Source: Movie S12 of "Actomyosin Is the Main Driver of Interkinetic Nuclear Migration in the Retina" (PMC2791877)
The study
The authors film living zebrafish embryos by confocal microscopy, from about 28-32 h after fertilisation, to follow nuclei of retinal neuroepithelial progenitor cells. These elongated cells span the epithelium from its apical to its basal surface, and their nuclei change position along that axis during the cell cycle (interkinetic nuclear migration). The study tests which parts of the cytoskeleton contribute.

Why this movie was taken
It belongs to the experiments in which microtubules are removed with the depolymerising drug Colcemide, added to the bath (20 µM in the text; the caption prints 20 mM). Nuclei are labelled with the chromatin marker H2B-RFP, shown here in grey. One nucleus was coloured red afterwards so it can be followed; the red is not a second marker. Single panel, 2 min between frames, about 60 min in all. No clock, scale bar or apical/basal label is visible in the frames supplied.

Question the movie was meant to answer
In a retina treated to remove microtubules, does the marked nucleus change position or shape over the hour, and if so, how and how quickly?

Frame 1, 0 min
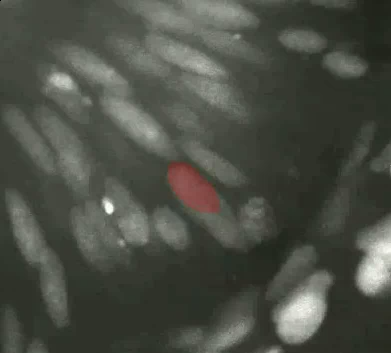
The retinal neuroepithelium is a pseudostratified sheet, in which each progenitor spans from apical to basal surface and its nucleus occupies only part of that length. H2B-RFP labels chromatin, so the cell bodies, processes and cytoskeleton are invisible here. In zebrafish retina, nuclei normally drift through G1 and S, then move rapidly to the apical surface around G2 and divide there. Microtubule motors or actomyosin contraction could supply the force, and pushing by neighbours could shift nuclei passively. Colcemide tests the first option: nuclei that depend on microtubule tracks should stall, while actomyosin could still move them. The drug should also prevent spindle assembly, so cells entering mitosis should arrest with condensed chromatin.

At this moment the marked nucleus appears to be in interphase, a smooth oval whose chromatin, still visible through the translucent overlay, is spread without condensed clumps. It lies roughly parallel to its slender neighbours, whose shared orientation probably follows the apicobasal axis, so the epithelium still looks ordered. A few small, intense chromatin bodies among them may be dying or mitotic cells. Beyond an unlabelled gap, nuclei lie at a different angle, perhaps in another fold or tissue. One frame shows neither which end is apical nor whether microtubules are gone.

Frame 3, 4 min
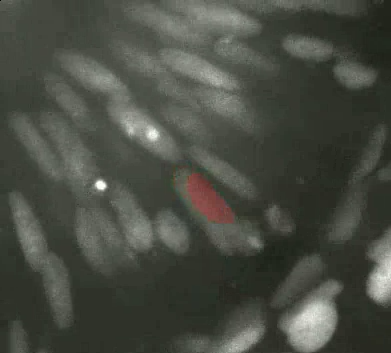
Over these four minutes the marked nucleus makes no clear migration of its own. It shifts in roughly the same direction as its neighbours and the nuclei across the gap, so most of the displacement is drift of the whole tissue. Its apparent narrowing is not a shape change, because the hand-drawn overlay now leaves part of the nucleus uncovered. A short stall cannot be tied to microtubule loss, since interphase nuclei often pause or drift.

The clearest change is next to it, at the tissue edge facing the gap, where a rounded nucleus with coarsely clumped chromatin comes apart. It becomes irregular by 2 min, and by 4 min two compact bodies lie about half a nuclear length apart: a larger mass toward the gap and a small bright piece nearer the marked nucleus. This could be anaphase, which would suggest that edge is apical and that this cell still had a working spindle. The two bodies are unequal, so a fragmenting dying nucleus or a focus shift fits too. Other intense bodies appear, vanish or shift against the drift, behaving more like mobile apoptotic fragments than mitotic chromosomes.

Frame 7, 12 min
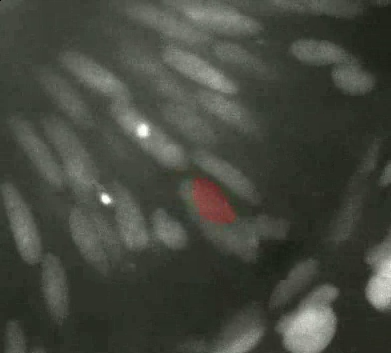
The marked nucleus still makes little progress of its own. After allowing for drift, its centre gains less than a tenth of its length toward the gap in these eight minutes. Its outline shortens, but chromatin remains uncovered at its rear and sides, so rounding cannot be claimed. A dark gap opens by 10 min between this uncovered chromatin and the nucleus behind. That could be the rear of the marked nucleus drawing forward, but the pale chromatin may belong to another nucleus lying alongside, and a tilt out of the focal plane would look similar. Nothing here yet calls for a contractile push.

At the edge facing the gap, the two compact bodies lose their brightness, the small piece after 6 min, and the larger becomes paler, broader and more even until it lies against its neighbour. Daughter chromatin decondensing after division would do this, which would argue against a mitotic arrest in that cell; defocus or a dying nucleus remains possible. One intense body between nuclei moves toward the gap until 8 min, then partly back, as a mobile apoptotic fragment might; another dims and brightens again, probably crossing the focal plane.

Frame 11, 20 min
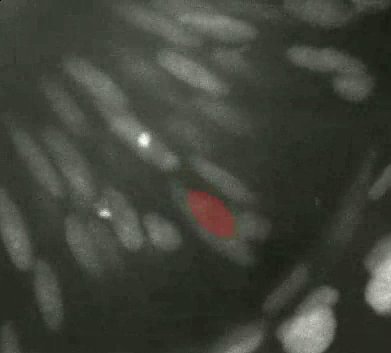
The marked nucleus now advances as a whole toward the gap-facing edge, more slowly than a typical rapid apical run. After allowing for neighbour drift, it gains roughly a sixth of its length in eight minutes, most clearly between 16 and 18 min. Its front moves as well as its rear, as expected of a nucleus travelling rather than shortening; the outline is now spindle-shaped, with a faint tapered tail outside the overlay. The slender neighbour barely moves along this axis, so tissue drift is not the whole cause. If the drug worked, microtubule tracks are not needed; actomyosin could supply the force, but neighbour crowding or tilting remains possible.

Ahead of it, one pale nucleus becomes more compact and draws back toward the marked nucleus, perhaps deforming under local crowding or leaving focus. One intense body slides along the nucleus it overlaps, so it probably lies outside that nucleus, as an apoptotic fragment would. The other shifts the same way, then dims and turns irregular.

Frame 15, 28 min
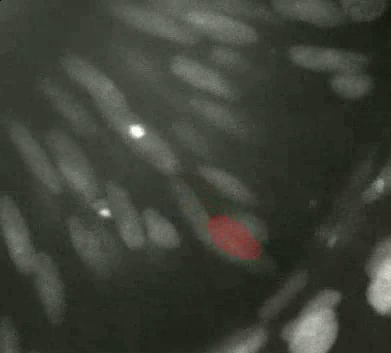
The marked nucleus now moves faster and independently of its labelled neighbours, travelling about half its length toward the gap-facing edge in eight minutes, at least three times the previous gain. Its front and rear both advance while neighbouring nuclei stay nearly still, making drift or tilting less likely, although a push from an unlabelled cell cannot be excluded. Progress is uneven: most occurs at 22-24 and 26-28 min, with little between, although the hand-drawn outline makes step size approximate.

Such bursts suggest intermittent force, probably actomyosin contraction, and this directed advance resembles rapid, probably apical, migration. If Colcemide removed the microtubules, this run does not need them; myosin activity is not visible here.

The pale material behind it has become a long, fairly even band, so the "tail" noted earlier may be another nucleus being uncovered, though a stretched rear remains possible. Across the gap, a bright body appears at 24 min and moves along a thin nucleus, perhaps mobile apoptotic debris.

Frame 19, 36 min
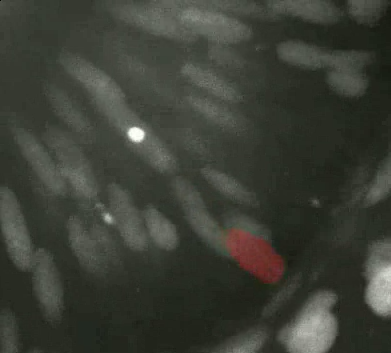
The marked nucleus completes most of its run, then slows as it nears the gap-facing edge. It advances nearly half its length relative to its neighbours, about as far as in the previous eight minutes. Roughly three quarters of this comes by 32 min, beginning with a step at 28-30 min as large as any before, and progress then tapers to almost nothing. The slowdown fits arrival at the tissue boundary, where no room remains, or weakening of the propelling force. The advance is not only a matter of the overlay: faint chromatin reaches ahead of it at 28-30 min into a previously dark gap, and may be the nucleus's own front.

The nucleus ends blunt and elongated rather than rounded, so there is no sign yet of the mitotic rounding expected at the apical surface. The thin nucleus just beyond lies across its path, perhaps in flat pigment epithelium, which would make this edge apical.

The band behind stays anchored at its far end while more is uncovered, favouring a separate nucleus over a stretched tail. If Colcemide worked, microtubules were dispensable for this run; actomyosin remains the likely, unseen motor. The brightest body becomes rounder without splitting, as a condensed apoptotic fragment might.

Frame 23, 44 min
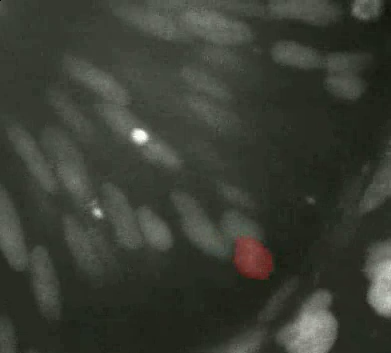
The marked nucleus now rounds up at the gap-facing edge instead of travelling farther, as expected of a progenitor entering mitosis after an apical run. It loses roughly a third of its length while its width hardly changes, mainly from 38 to 44 min. Allowing for the drift of its neighbours, its rear closes up while its front pulls back a little. From 42 min its chromatin, seen faintly through the overlay, also becomes patchier, which would fit early condensation, although overlap with pale neighbours and image compression can add unevenness. Cells round in mitosis through cortical actomyosin tension and osmotic swelling [PMC7423972], so rounding is compatible with Colcemide. The drug should then block spindle assembly and cause arrest.

The shortening may be partly optical, because the pale nucleus behind also looks somewhat shorter and another beside it fades, suggesting a focus shift. The brightest body nearly vanishes at 40 min and returns in almost the same place, so it left focus rather than dissolved. The long band beneath it now resolves into two nuclei, correcting any impression of one stretched nucleus there.

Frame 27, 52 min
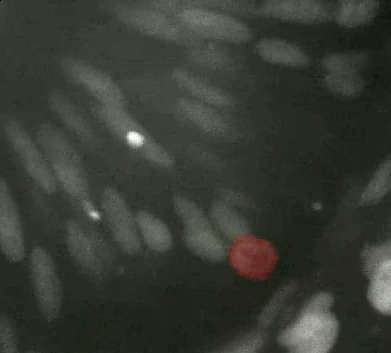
The marked nucleus stays at the gap-facing edge and completes its rounding, which strengthens the case that the cell is entering mitosis after an apical run. It becomes nearly circular, and its outlined area grows by roughly a third, mostly after 48 min, while its centre hardly moves. Its chromatin stays patchy under the overlay, as it would if condensation had begun.

The larger outline does not establish swelling: the nucleus may be wider in this focal plane, or the overlay may be drawn more generously. Nor do I see the compact bright chromosomes or plate expected later in mitosis, so this could be late G2 or prophase; overlap with neighbours and image compression make the texture uncertain. Eight minutes without division is too short to show Colcemide arrest.

The pale nucleus behind it becomes broader at its end beside the marked nucleus, perhaps through crowding as the rounded cell takes up space, although an overlapping nucleus could look similar. It remains short, so a focus shift may still contribute to the marked nucleus's rounded look. The slender neighbour alongside has almost faded from the plane.

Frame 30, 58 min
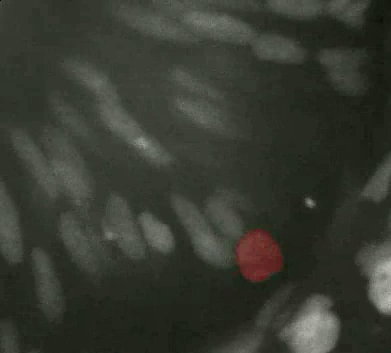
The marked nucleus holds its place at the gap-facing edge and stays rounded, so its run appears finished. It shifts only slightly, about as far as the neighbours drift. Its outline shrinks and becomes angular at 56 min, then enlarges again by 58 min; this reversal is probably variation in the overlay, and it weakens the growth I reported at 52 min. No metaphase plate or division appears. Mitotic entry after a probable apical run remains the best reading, but arrest is unproven: an untreated nucleus followed in the same study also took about a quarter of an hour from rounding to visible daughters.

The pale nucleus behind lengthens into a slim, curved spindle by 56-58 min, so its broad end at 52 min was probably focus or overlap, not lasting crowding. The marked nucleus stays round meanwhile, so a shared focus shift explains its rounding less well. The brightest body dims abruptly at 58 min, while the smaller one disappears and a faint spot appears farther toward the edge, perhaps the same apoptotic fragment moving and leaving focus.

Over the hour, then, a nucleus in a Colcemide-treated retina still advanced in bursts and rounded up. If microtubules were gone, another force, plausibly actomyosin, moved it.

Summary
Retinal progenitors keep their nuclei at different depths of a pseudostratified epithelium and normally bring them to the apical surface before dividing. H2B-RFP shows only the nuclei, so the force-producing machinery is inferred. From 0 to 12 min the marked nucleus mostly drifted with the tissue, and from 12 to 20 min it crept toward the edge facing the unlabelled gap. The main run came in bursts between about 22 and 32 min, while most neighbours stayed nearly still. It then slowed at that edge, shortened by 44 min and was nearly circular by 52 min, remaining there at 58 min. Its chromatin looked patchier from 42 min, but no plate or division was seen, so mitotic entry after an apical run is the best reading rather than a proven one. If Colcemide removed the microtubules, another force drove the run. Actomyosin contraction is the likely candidate but is not visible here.

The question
Partly answered. The marked nucleus changes both position and shape. It advances toward the gap-facing edge by roughly one to one and a third original nuclear lengths beyond the drift of its neighbours (compare 0, 12, 28 and 36 min). Its fastest eight minutes, about 22-30 min, cover some 0.6-0.7 of a length; an untreated nucleus in the same study covers about 0.8 in its fastest eight minutes, so the run is not obviously slow. Without a scale bar I cannot give a speed in micrometres. It changes from an elongated oval at 28 min to shorter at 44 min and round at 58 min. The movie does not show that microtubules were absent, what supplied the force, or which edge is apical. In the study's companion movie, growing microtubule ends fade only about two to three hours after the drug is added, and where this hour falls after drug addition is not stated. One nucleus, a hand-drawn overlay and no untreated comparison within this movie also limit the conclusion.

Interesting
1. Neighbouring nuclei may exchange places. Pale chromatin lies ahead of the marked nucleus at 0 and 12 min, but separate nuclei lie behind it by 44 min. The runner may squeeze past or displace others. Confidence is low, because focus changes or a tracking error could look similar. Mosaic, differently coloured nuclei with membrane labels, followed in 3D, would test this.

2. Small intense chromatin bodies shift along nuclei or change brightness, and one persists in the gap from about 18 to 58 min, growing brighter. They may be apoptotic debris, perhaps carried by phagocytes or neighbouring cells; moderate confidence for debris, low for transport. Annexin V, a caspase reporter and a phagocyte marker, with untreated controls, would test this.

3. A clumped nucleus at the gap-facing edge at 0 min separates into two compact bodies by 4 min, which pale and even out by 12 min. This sequence resembles chromosome segregation and decondensation, which would be unexpected if the drug had fully blocked spindles; a dying nucleus or loss of focus could look similar, because the bodies are unequal. Confidence is low. Phospho-histone H3 and caspase staining, plus live tubulin imaging in 3D, would help separate these.

